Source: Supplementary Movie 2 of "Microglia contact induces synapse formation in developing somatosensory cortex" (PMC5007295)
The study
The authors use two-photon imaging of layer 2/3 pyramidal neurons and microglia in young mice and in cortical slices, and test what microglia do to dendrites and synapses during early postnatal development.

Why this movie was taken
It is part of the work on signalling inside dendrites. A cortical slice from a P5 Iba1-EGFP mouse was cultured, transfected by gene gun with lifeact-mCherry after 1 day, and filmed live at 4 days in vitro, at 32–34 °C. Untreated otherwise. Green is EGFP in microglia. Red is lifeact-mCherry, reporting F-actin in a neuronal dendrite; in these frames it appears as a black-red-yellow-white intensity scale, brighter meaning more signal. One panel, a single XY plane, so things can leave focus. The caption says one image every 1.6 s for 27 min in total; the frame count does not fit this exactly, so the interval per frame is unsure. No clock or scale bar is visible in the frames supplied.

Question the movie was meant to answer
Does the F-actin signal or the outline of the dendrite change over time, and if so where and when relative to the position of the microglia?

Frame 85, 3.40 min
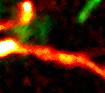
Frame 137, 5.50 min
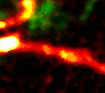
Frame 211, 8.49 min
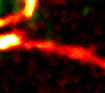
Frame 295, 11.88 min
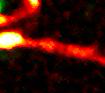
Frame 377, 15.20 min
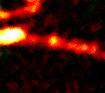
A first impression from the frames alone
A small actin patch touched in bouts condenses minutes later and becomes the base of a filopodium. Seen: EGFP strands meet this patch at about 2.75-3.25 min and in bouts at 5.7-8.2 min. Its lifeact does not stay raised when EGFP leaves. It becomes a compact focus by about 12 min, bulges at 14-15 min and carries a continuous thread by about 18-19 min. The patch farther along ends dimmer and without a protrusion. Known: in cultured neurons actin patches usually precede dendritic filopodia. Inference: the delay suits a slow intermediate step, such as calcium-dependent or adhesive signalling recruiting actin nucleators, better than direct pulling of membrane. A chance event is equally allowed by one example.

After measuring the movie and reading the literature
Actin spot forms after microglial touch, then filopodium
In one filmed dendrite, a faint actin patch touched by a microglial cell tightens into a bright dot a few minutes after the touching stops and carries a thin filopodium, the same event the source paper plots in Figure 2g,h and draws in Figure 6a.

This is one event at one site, so cause and mechanism are untested: the movie has no calcium signal, no volume marker and no set of untouched patches.

What is seen is real. Microglial fingers touch a short stretch of a lifeact-labelled dendrite in several bouts, EGFP peaking at frames 77, 121, 145, 179 and 195, and leave by about frame 209. A weak, broad patch was already there before contact. Its summed excess over the flanks was 786 before contact, 627 between bouts and 868 just after; by about frame 450 it was 2047, with non-overlapping bootstrap intervals, and the patch had narrowed from about 11 to 7 px. A thread is clear by frames 461-471, while the farther patch dimmed with no protrusion.

Several measurements go against the first reader. Absolute site brightness ends only about 10% above its start because the whole shaft dims, so ratios exaggerate the gain. The nub crosses threshold before the focus in 9 of 9 settings, so a long wait between focus and bulge is not supported. Shaft to the left was overlain by EGFP in 24-36 of 77 frames and formed no focus. The minutes are about 1.5x too long: three green peaks from Figure 2h give 1.62 s per frame, and that fit predicts the two filopodium peaks to within two frames. Contact end to focus onset is then about 2.4 min, and to clear thread 6.7 min.

The delay argues against continuous pulling here, but Movie 1 shows a nub within one 1-min step of contact, so the delay cannot be generalised. It does not single out calcium or adhesion. A spontaneous filopodium from a patch that happened to be touched remains a serious rival, since actin patches precede 89% of filopodia in neurons cultured without microglia. The paper's six contact sites and its contact-versus-no-contact rates favour a causal role.

The finding is in the source paper. Figure 2g shows this focus and filopodium, Figure 2h plots the bouts, delayed actin rise and filopodium start, and Figure 6a draws small actin patches converging into one focus after the microglial tip leaves. The Discussion weighs attraction against de novo induction. The nearest other papers give the patch-to-filopodium order without microglia and microglia-induced filopodia in slices. What is left is small: at this one site the actin patch preceded contact and the nub was no later than the focus. Raw data from many sites with a fill marker would be needed.

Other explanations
1. Spontaneous filopodium from the pre-existing patch, contact coincidental or attracted: about 0.3. For: patch before contact; f-tractin patches precede 89±6% of filopodia in cultured neurons without microglia. Against: contact-site statistics in the paper.
2. Continuous pulling of membrane: below 0.05 here; the thread is clear 252 or more frames after EGFP leaves. A brief earlier pull leaving a mark is not excluded, and in Movie 1 the nub appears within one 1-min step, with EGFP still near, so the long delay is not general.
3. Focus or bleaching artefact for the whole event: about 0.05. It inflates ratios but does not make raw excess rise 2.6x and narrow.
4. EGFP bleed into red: rejected for the focus (EGFP 2-6 at the site when it forms); explains bright flashes during contact.
5. Local volume rather than F-actin: cannot be excluded, no fill channel.

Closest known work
PMC5007295 (source; opened): nearest; same event, bouts, delay and condensation scheme. Left over: only the pre-contact patch and nub timing at 1 site.
PMC4381785 (opened): actin patches (f-tractin against cytosolic reference) precede 89±6% of filopodia in cultured neurons; same order, no microglia.
PMC5964317 (opened): microglial contact in hippocampal slices followed by spine-head filopodia (13/31) and shaft filopodia (4/31); no actin reporter in the passages read.
PMC9998662 (opened): MIM/EVL foci immediately precede dendritic filopodia; no microglia.
PMC7470825 (abstract only): microglia and new filopodia from spine heads or boutons after synapse photoablation.

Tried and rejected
Edge tracking of the dense accumulation failed after about 8 min. An earlier Gaussian amplitude x width estimate (1.3x raw) is replaced by the bootstrapped summed excess (2.6x); the two differ, so the size of the gain depends on method. Automated shaft profiling in Movie 1 was too noisy; I rely on the frames. The ratio spike at 20.8 min is one dim frame. The Figure 2g '8 min' panel resembles movie frames 71-79 by eye (about 5.5 min on the matched clock), but could not be aligned, so no mislabelling is claimed. Searches found no other microglia-dendrite actin imaging.

